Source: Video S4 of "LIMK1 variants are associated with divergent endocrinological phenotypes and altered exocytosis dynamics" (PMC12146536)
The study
The authors ask how two patient missense variants of LIMK1, a kinase that regulates actin through cofilin, affect the actin cytoskeleton and exocytosis, using patient cells and rat insulinoma (INS-1) cells, which secrete insulin.

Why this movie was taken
It is the unprocessed, entire-cell view of an INS-1 cell stably expressing wild-type human LIMK1, the reference for the variants. Cells were transfected with NPY-pHluorin, a vesicle cargo tagged with a pH-sensitive GFP that is quenched at acidic pH and fluoresces at higher pH. Single greyscale TIRF panel, with a white outline drawn on it. The protocol was 15 s in low glucose/potassium, then 60 s in high glucose/potassium, one image every 0.2 s; which part this file covers is not stated. No printed clock or scale bar.

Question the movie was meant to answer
When and where do exocytotic events appear in the cell, and how bright and long are they?

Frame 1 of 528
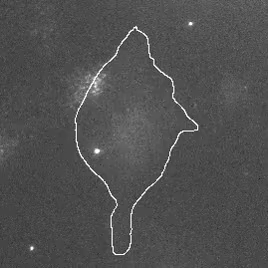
The cell inside the outline is an insulin-secreting INS-1 cell, with a broad body and one narrow process, seen by TIRF only in the thin layer where its membrane meets the glass. Its dense-core granules carry NPY-pHluorin in an acidic lumen, so docked granules should be nearly dark. When a fusion pore opens, protons escape and the reporter brightens. It then fades as NPY disperses, or as the pore recloses and the granule reacidifies. In beta cells, glucose raises ATP and closes KATP channels, while high potassium depolarises the membrane directly. Either way, calcium enters and triggers SNARE-mediated fusion. Cortical actin both restrains granules and helps drive release, and LIMK1 stabilises it by phosphorylating and inhibiting cofilin. The movie tests when and where wild-type LIMK1 permits fusion.

At the start the cell looks mostly quiet: its footprint is dim, with a faint central haze, probably residual reporter fluorescence from membrane or deeper compartments. One compact bright spot lies near the cell's edge. It could be a granule already open, but similar spots outside the outline make a persistent particle just as plausible. The mottled patch straddling the border may belong to a neighbouring cell. Only duration can separate fusion from fixed signal.

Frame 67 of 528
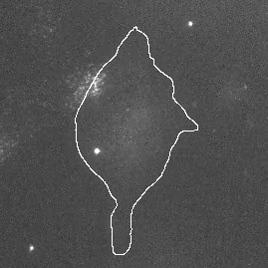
The cell remains essentially at rest, with no bright flash of NPY-pHluorin anywhere in its footprint. This fits docked granules that stay acidic and closed, as expected before calcium entry rises. The movie does not mark when stimulation begins, but two clocked close-up clips from the same study stay in low glucose and potassium until 15.0 s. If this recording follows the same schedule, this whole interval is unstimulated baseline.

The compact bright spot near the edge has kept its place and brightness throughout, like the matching spots outside the cell. That weakens the idea of an open granule releasing NPY, since its signal should fade as cargo disperses or the lumen reacidifies; a fixed fluorescent particle is now more likely.

One faint punctum at the upper edge of the central haze is present from the first seconds and stays in place. It is too dim and steady to call a fusion: a weakly fluorescent granule resting in the TIRF layer is as plausible as a narrow pore. The border patch looks grainier, but puncta outside the cell sharpen too, so a small focus shift probably explains it.

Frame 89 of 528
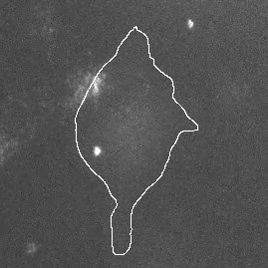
The cell still shows no exocytosis: no new NPY-pHluorin flash appears in its body or narrow process, so any docked granules probably remain acidic and closed. The apparent change, from about 16.5 s, is a loss of focus. The bright spot near the edge swells and distorts just as the particles outside the cell do, one of which spreads into a dim blur, so its broadening is not cargo spreading from an open granule. This shared behaviour strengthens the fixed-particle reading.

The border patch smears at the same moment, its puncta merging into streaks, so neither granule clustering nor release can be inferred there. The faint punctum by the central haze can hardly be made out; blur could hide it, so its loss says nothing about reacidification.

High glucose and potassium probably arrive in this interval. Clocked clips from the same study switch solution at 15.0 s, and here the whole field, cell and background alike, brightens slightly at about 16 s, just before focus slips. Both variant recordings also show a whole-field change at about 16 to 18 s, so solution exchange is the likely cause. No secretory response is visible yet, and dim fusions could now be missed.

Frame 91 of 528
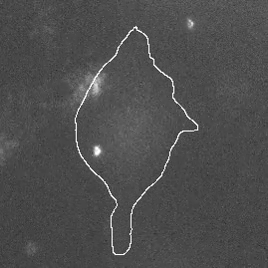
The cell does not visibly secrete over these two frames, about 0.4 s: no new NPY-pHluorin flash appears in the body or the process. Pore opening usually neutralises a granule's lumen within a frame or so at this rate, so a bright fusion starting here should have shown as an abrupt new spot. Its absence suggests that docked granules stay closed and acidic, though a dim event could be lost in the blur.

The defocus is still deepening. The particle beyond the cell's upper end fades into a small ring with a darker centre, and the border patch softens further. The bright spot inside the cell becomes slightly more diffuse at the same time, so its change again reads as optics, not NPY dispersing or a lumen reacidifying. Whether calcium has begun to rise cannot be judged from this silence.

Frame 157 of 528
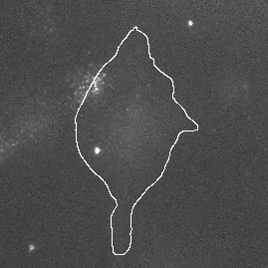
The cell still shows no clear exocytosis over these 13 s or so: no bright new NPY-pHluorin spot stands out in the body or process in any frame. The silence is only partly informative, because the cell stays out of focus until about 29 s, so dim fusions could have been lost for most of the interval. The spot near the edge then tightens back to a compact point in the same place, as do the particles outside the cell, which confirms that its broadening was optical and not NPY dispersing.

The border patch separates again into discrete puncta, probably weakly fluorescent granules or membrane structures, perhaps in a neighbouring cell; their reappearance with focus is not a burst of fusion. The faint speck at the upper edge of the central haze is visible again. A second punctum begins to emerge above the haze over the last 1.5 s. It was absent while the cell was in focus before the blur, so it has probably entered the TIRF layer or begun to lose acidity since then. It is too dim and gradual to call release.

If stimulation began at 15 s, as the clocked companion clips indicate, the cell has had about 16 s without an obvious response. Depolarised beta cells often secrete within seconds, so few labelled granules may be release-ready here, although the blur hides most of that early window.

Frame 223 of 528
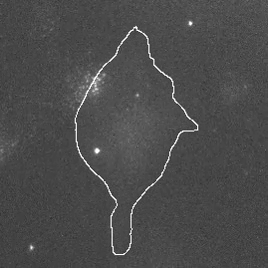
The cell has now probably released its first clearly visible granule. At 41.8 s a compact NPY-pHluorin spot flares inside the edge nearest the pointed corner, stays bright for about 1 s, and falls to background almost completely within one 0.2 s step. The fixed particles stay sharp and constant, so focus cannot explain it. The site was not dark beforehand: a dim spot grew there over about 5 s, to roughly 30% of the peak, and then more than tripled within 0.4 s. A granule approaching the membrane, or slowly losing acidity, could explain the dim phase; abrupt opening of a pore and neutralisation of the lumen could explain the flare. So sudden an end fits escape of NPY through a widened pore better than slow reacidification, but with no spreading cloud this is not proven.

If stimulation began at 15 s, this release came about 27 s into it, but one event cannot establish that it was evoked. The punctum above the central haze strengthens until about 34 s and then persists for about 10 s without fading, which does not resemble this brief flash. The border patch shows no comparable burst.

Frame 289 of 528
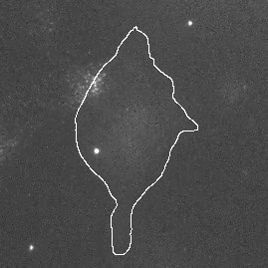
The cell now probably releases two more granules, almost together. At 50.0 s a compact NPY-pHluorin spot flashes near the tip of the upper lobe. Within 0.2 s a second and much brighter one appears on the side of the body between that lobe and the pointed corner. Each lasts about 0.8 s and then vanishes, the brighter one almost completely in a single 0.2 s step. The fixed particles stay sharp, and a random stray spot would be unlikely to hold its place for four frames, as these do; one spot outside the cell just before them lasts a single frame and is not counted. Neither site was active before, and neither matches the first flash. Pore opening followed by rapid loss of NPY is the likeliest sequence, though no spreading cloud confirms it.

The punctum above the central haze, steady for over 10 s, was lost shortly before, within about 0.8 s at 46 s, and does not return. If this was a granule held open by a narrow pore, it may have reclosed and reacidified, or the pore may have widened and let NPY escape. A weakly fluorescent granule could equally have left the TIRF layer, and bleaching is possible. The fainter speck at the haze's upper edge stays near the detection limit.

If stimulation began at 15 s, these releases come about 35 s into it. The border patch keeps its grainy clustering without a burst.

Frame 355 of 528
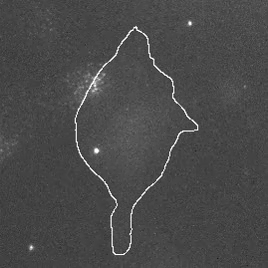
The cell shows no clear NPY-pHluorin flash in its body or process in any frame over about 13 s, so visible release still amounts to three probable events. The fixed particles stay sharp, so defocus is not hiding bright fusions.

The border patch keeps its puncta in nearly the same cluster, with only flicker-sized changes in brightness. Fusing granules should light up and fade one by one, so this persistence fits weakly fluorescent granules or membrane structures held in place, perhaps by cortical actin, which is a guess. The speck at the upper edge of the central haze stays faint and near the detection limit, and the vanished punctum has not returned.

If stimulation began at 15 s, this silence falls in the second half of the minute in high glucose and potassium. All three probable releases would then lie between about 27 and 36 s after the switch, without a sustained second wave. With so few events, that pattern could be chance.

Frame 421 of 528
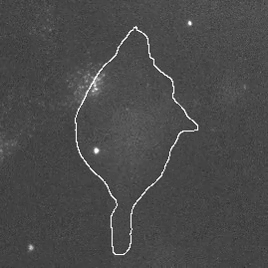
The cell stays quiet for another 13 s or so, with no clear new NPY-pHluorin flash in the body or process in any frame, so the count remains three probable fusions. One outside particle softens slightly, but not enough to hide a bright event.

The faint speck at the upper edge of the haze fades in and out of detection at the same spot. That fits a weakly fluorescent, tethered structure better than repeated release. The border patch only flickers, keeping its arrangement.

If stimulation ran from 15 to 75 s, as stated for the protocol and shown by clocked companion clips, it should have ended during this interval, and the recording continues beyond it. The cell would then have answered a full minute of high glucose and potassium with three visible releases in this footprint. Few labelled, release-ready granules or restraint by LIMK1-stabilised cortical actin could explain so sparse a response, but the movie cannot distinguish them.

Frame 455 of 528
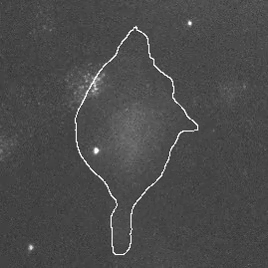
The cell's deeper or diffuse NPY-pHluorin pool brightens at the very end of the interval: the central haze, nearly steady for over 5 s, becomes clearly stronger within about 1.2 s, roughly 91 s into the movie. It spreads across the mid-body without a bright point source, unlike the compact flash near the pointed corner, so it should not be counted as a fusion at the glass-facing membrane.

The fixed particles stay sharp and the border patch does not brighten to match, which argues against a large focus shift or a uniform rise in illumination. Possible causes are neutralisation of many acidic compartments deep in the cell, release at the upper membrane seen out of focus, or the cell settling closer to the glass. Stray deeper illumination is also possible. If lumens are being neutralised, the haze should keep rising and granules should appear; a single release should fade. The tethered speck remains faint, and no new punctum accompanies the change.

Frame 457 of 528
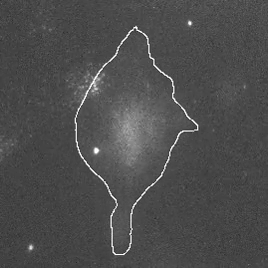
The cell's deeper NPY-pHluorin pool is probably being neutralised. The haze brightens at each step over these 0.4 s and becomes strongest along the mid-body, where the cell is probably thickest. A single fusion at the upper membrane should brighten abruptly and then fade, so this continued, broad rise makes it less likely. Many acidic granules and Golgi-related compartments losing their proton gradient together, out of focus above the TIRF layer, would fit better.

In other INS-1 cells, ammonium neutralises NPY-pHluorin granules and brightens them about ninefold [PMC4474633], so it can reveal the quenched store. The stated protocol does not mention it, but both variant recordings of this set also end in a sudden whole-cell brightening, one of them about 3 s after the 75 s point. An added weak base is therefore the best explanation for both this late rise and the recording running on; it remains an inference. The fixed particles and border patch do not brighten, which still argues against a general increase in illumination, although the cell settling onto the glass remains possible.

No compact flash appears, so the rise adds nothing to the exocytosis count. Discrete granules have yet to emerge clearly from the haze, as widespread neutralisation would predict.

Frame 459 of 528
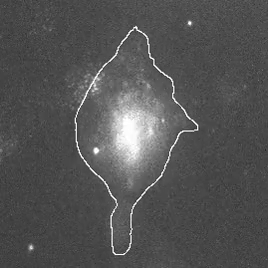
The cell's internal NPY-pHluorin pool is now brightening at an accelerating rate, and the pattern increasingly fits widespread loss of acidity. Within 0.4 s the mid-body core rises until it saturates, while weaker signal spreads toward the upper end and the neck of the process. Discrete puncta begin to emerge around the core, the clearest on the side facing the pointed corner, as predicted if labelled granules are being neutralised together. A weak base such as ammonium chloride, which crosses membranes and raises lumenal pH without any fusion, would do this; its addition remains a guess.

These puncta should therefore not be counted as exocytosis, although a real fusion among them could not be told apart, and saturation would hide one in the core.

The fixed particles stay constant. The border patch does not brighten either, so it probably holds little quenched reporter, making the earlier idea of weakly fluorescent acidic granules there less likely. The cell pressing closer to the glass is not fully excluded.

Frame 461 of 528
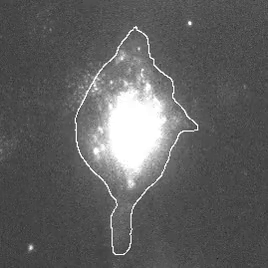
The cell's labelled granules are now lighting up almost together, which strongly favours widespread loss of lumenal acidity over individual fusions. Within 0.4 s, puncta appear or brighten in the upper lobe, above the core, beside the fixed particle and at the neck of the process, while the saturated core expands to fill much of the mid-body. That core is probably a dense pool of granules and Golgi-related compartments above the TIRF layer, with glare exaggerating its size. It brightened first, perhaps only because it holds the most reporter.

The fixed particles and border patch do not brighten, and puncta appearing at such scattered sites make simple settling onto the glass less likely. A weak base still fits, but remains a guess.

These puncta suggest that quenched granules already lay near the membrane, so a lack of labelled granules alone no longer explains the sparse release well; low release-readiness or actin restraint remain possible. The process shows no clear puncta and probably holds few granules.

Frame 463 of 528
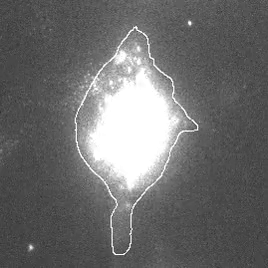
The cell's acidic stores are still losing their proton gradient: NPY-pHluorin keeps brightening over these 0.4 s instead of peaking and fading. In the upper lobe, puncta that were already visible grow stronger in place from step to step and others join them. Their fixed positions fit granules neutralising where they sit rather than travelling to the membrane. Cargo is probably still enclosed, but 0.4 s is too short to rule out release, since the earlier probable fusions stayed bright for about 0.8 to 1 s.

The saturated core now takes in the puncta beside the fixed particle and those leading toward the upper lobe and process. It glows past the cell's outline, so out-of-focus light exaggerates the area occupied by granules, and fusions there cannot be scored.

Signal also strengthens toward the pointed corner, and a faint spot appears where the process begins, so the process may not be entirely without granules as I suggested. The border patch and outside particles stay steady, which still favours a change of pH inside this cell over brighter illumination.

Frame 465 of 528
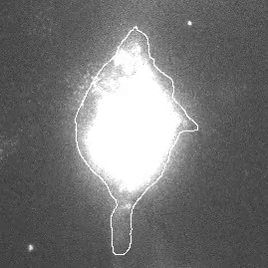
The cell's NPY-pHluorin stores are still losing their acidity, and the signal has not yet levelled off. Within 0.4 s the saturated core grows in both steps, reaching the upper lobe and the base of the pointed corner. Labelled compartments in the upper lobe brighten until most of their puncta merge. The small spot where the process begins also strengthens, with a fainter one now beside it, so a few granules probably sit at its entrance; most of the process shows only a diffuse glow, which could be scattered light.

The remaining upper-lobe puncta lose their round outlines and look streaked. Released cargo could do this, but the border patch smears too, so slight movement or defocus of the cell is more likely. Particles outside the cell stay compact, which argues against a large focus change.

A weak base remains the best guess. The expanding glow also falls outside the outline, so it does not measure granule spread, and the exocytosis count is unchanged.

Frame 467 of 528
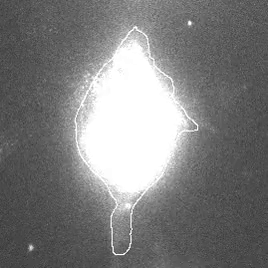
The cell's NPY-pHluorin stores are still losing acidity, with no plateau about 2.4 s after the haze began to rise. The upper lobe now saturates almost to its tip, leaving only a small mottled gap by frame 467, so its labelled compartments have joined the core's signal. Some of this spread is glare, which also lights the area beyond the outline.

The spot at the entrance to the process is the most informative, since it is still resolved. It has strengthened in place over about 0.8 s and is now compact and brighter, without a spreading cloud. A fusing granule would usually brighten within a frame or so, so this gradual rise fits a closed granule being neutralised where it sits, although a narrow pore is possible. The rest of the process stays dim, consistent with few granules there.

The border patch returns from smears to discrete puncta, supporting brief movement or defocus as the cause of the earlier streaking, rather than cargo release. The exocytosis count is unchanged.

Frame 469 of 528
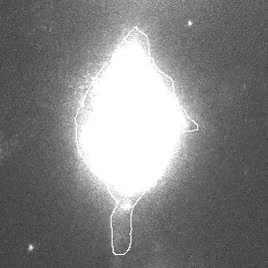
The cell's NPY-pHluorin compartments are still losing acidity about 2.8 s after the rise began. The last mottled gap in the upper lobe fills by frame 468, and saturation then advances toward the tip, the pointed corner and the neck of the process. The core can no longer show a plateau because it is saturated, but this advancing margin implies that total signal is still rising. Glare contributes to the margin, so it does not trace granules moving outward.

The granule at the entrance to the process brightens at frame 468 along with its fainter neighbour, and by frame 469 the two blend into a broader patch. NPY spreading from an open pore could look like this. However, the border patch smears in the same frame, so slight movement or defocus, added to the core's glow, is more likely. This granule therefore no longer gives clean evidence that it remains closed.

Particles outside the cell stay steady, which still favours a pH change within it. The exocytosis count is unchanged.

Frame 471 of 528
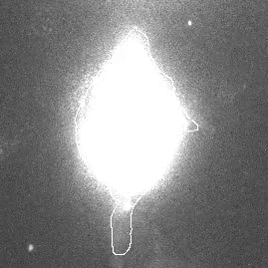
The cell's NPY-pHluorin compartments are probably still losing acidity, with no plateau about 3.2 s after the rise began. The saturated margin advances in both steps, nearly reaching the tip of the upper lobe and filling most of the edge between there and the pointed corner. The patch at the entrance to the process also brightens and now almost joins the core, while the rest of the process stays dim, so few labelled granules probably lie further along it.

The strip of cell beside the border patch fills more slowly and is still mottled. This periphery may be thin and poor in granules, although distance from the bright core would give the same delay.

The border patch is now fading into the core's glow, so it can no longer serve as a steady reference. The outside particles do not brighten, and the lower one softens slightly, which still argues against stronger illumination. Fusions cannot be scored in the saturated body, so the count remains three probable events.

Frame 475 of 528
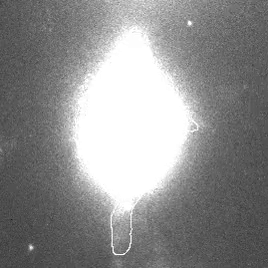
The cell's NPY-pHluorin compartments are probably still losing acidity, but the brightening may be slowing about 4 s after it began. The saturated margin crossed much of the upper lobe in about a second earlier; over these 0.8 s it advances only through the remaining rim, filling most of the tip and the edge toward the pointed corner. Lumens approaching the pH of their surroundings would slow in this way, since the proton gradient is running out. The margin also now reaches the cell's edge, where little labelled material remains, so a true plateau cannot be claimed.

The strip beside the border patch is now almost filled. Its delay therefore needs no special lack of granules; distance from the bright core, with glare spreading outward, is enough to explain it. The patch at the process entrance has merged with the core, while the process beyond stays dim.

Outside particles remain steady, still arguing against brighter illumination. Fusions in the body remain unscorable.

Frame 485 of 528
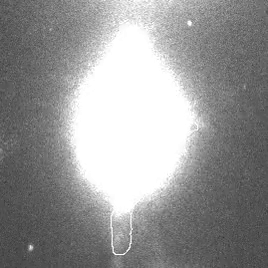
The cell's NPY-pHluorin compartments are now probably close to the pH of their surroundings, because brightening has slowed sharply about 6 s after it began. Over these 2 s the saturated margin creeps outward only slightly, at the upper tip, toward the pointed corner and into the neck of the process, whereas earlier it crossed much of the upper lobe in about a second. A nearly spent proton gradient would do this, although saturation hides the true level in the body. The signal does not fall back, as it might if released cargo were washing away or granules were reacidifying.

A separate glow strengthens beyond the cell's upper tip, at the edge of the field. It may come from a neighbouring cell just out of view that is also losing lumenal acidity, which would favour a bath-applied weak base over an event private to this cell; scattered light remains possible.

The outer process stays dim, so it probably holds little reporter. No fusion can be scored in the body.

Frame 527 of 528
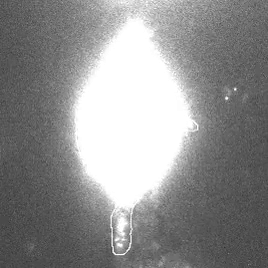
The process does hold labelled granules, or similar NPY-pHluorin compartments, correcting my earlier reading that it contains few. Several bright puncta line up along it at about 99.3 s, appearing within about 0.4 s, then keep their places for the remaining 6 s. They neither fade nor spread, so they look like neutralised, still-enclosed stores rather than a burst of fusion.

Their sudden appearance is probably a focus change: the old outside particles blur away as two others sharpen, and a faint smudge remains where the lower one sat. The granules may have neutralised earlier, unseen, so their timing cannot be read. Fusions in the process could likewise have been missed before.

The body stays saturated about 14 s after the rise. Its glow jumps outward at about 97.8 s and pulls back at about 99 s, together with focus shifts and background changes, so neither step reports a change in pH. The margin then holds nearly constant. This fits a sustained loss of acidity, probably from an added weak base, though saturation hides any modest decline. The movie ends with three probable exocytotic events: one near the pointed corner, one near the tip of the upper lobe and one on the side of the body between them, each bright for 1 s or less. This is a minimum count, because dim events and those in the blurred early seconds of stimulation could be missed.

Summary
INS-1 cells store NPY-pHluorin in acidic granules, where it is quenched. A granule that fuses neutralises and brightens, then fades as NPY escapes or the pore recloses and the lumen reacidifies. Calcium entry triggers fusion, while LIMK1-stabilised actin may restrain or support it.

For about 90 s this cell stayed nearly dark. Three compact flashes were probably exocytosis: one near the pointed corner at about 42 s, and two almost together at about 50 s, near the tip of the upper lobe and on the side of the body between them. A punctum above the central haze rose from about 30 s, was steady for over 10 s, then vanished within about 0.8 s at 46 s. It may have been a granule, but its release is unproven.

From about 91 s the internal pool brightened. Scattered puncta lit almost together, and the body saturated from the centre outward until spread slowed near 97 s. This fits a general loss of lumenal acidity, probably from an added weak base such as ammonium chloride. The stated protocol does not mention it, but both variant recordings end in a similar whole-cell brightening. At about 99 s, aligned puncta appeared in the process with a focus change and persisted. The body was still saturated at the end.

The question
The movie answers in part. I found three probable exocytotic events. The first, near the pointed corner (frames 210–214, 41.8–42.6 s), stayed bright for about 1 s after about 5 s of slow dim brightening at the same site. The second, near the tip of the upper lobe (frames 251–254), and the third, on the side of the body between that lobe and the pointed corner (frames 252–255), each lasted about 0.8 s and had no such prelude. Relative to local background, the peak of the second was a little under half that of the first, and the third was at least a third brighter than the first; its centre saturated, so its true peak is unknown. All three ended within about 0.2 to 0.6 s, without a visible cloud. The long-lived punctum is a fourth, weaker candidate. No other clear flash appeared in any frame before the late rise, but this is a minimum count, because blur from about 16.5 to 29 s could hide dim events.

The movie has no clock. Clocked clips from the same study switch to high glucose and potassium at 15.0 s, and a field-wide disturbance here at about 16 s fits that. The events would then fall about 27 and 35 s into stimulation, and none was seen before it. Three events in one cell cannot prove that they were evoked. From about frame 459, saturation prevents scoring in the body; frames 457–467 show collective neutralisation rather than a burst of fusion. One cell cannot show an effect of LIMK1.

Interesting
1. The cell holds a large quenched reserve but released little of it visibly. In hippocampal neurons too, only 1–6% of dense-core vesicles fuse, depending on stimulation [PMC6187028]. Lack of labelled granules is therefore an unlikely explanation; poor priming, weak calcium entry or actin restraint could be. I am fairly sure of the reserve, but not of the cause. Calcium imaging with mild actin depolymerisation or LIMK inhibition, and ammonium chloride normalisation, would test this.

2. One granule brightened dimly for about 5 s before it flared, while two others lit from darkness within 0.2 to 0.4 s. The first may have approached the membrane or opened a narrow pore before releasing. The difference in time course is clear; its cause is a guess. A pH-insensitive cargo tag imaged together with NPY-pHluorin would separate arrival from pore opening.

3. The process contains stable, aligned puncta, possibly granules held on microtubules or actin. Their presence is clear; their identity and tethering are guesses, since focus changed as they appeared. Cytoskeletal labels in focus-locked imaging would test this.

4. The core brightened before the periphery. Deep Golgi-related stores might neutralise sooner, but more reporter there, with out-of-focus glare, is the simpler explanation. My confidence in a real pH sequence is low. Ratiometric pH imaging by confocal microscopy at unsaturated exposure, with a Golgi marker and a timed weak base, would separate these. It would also show whether a neighbour's glow beyond the upper tip rises together with this cell.

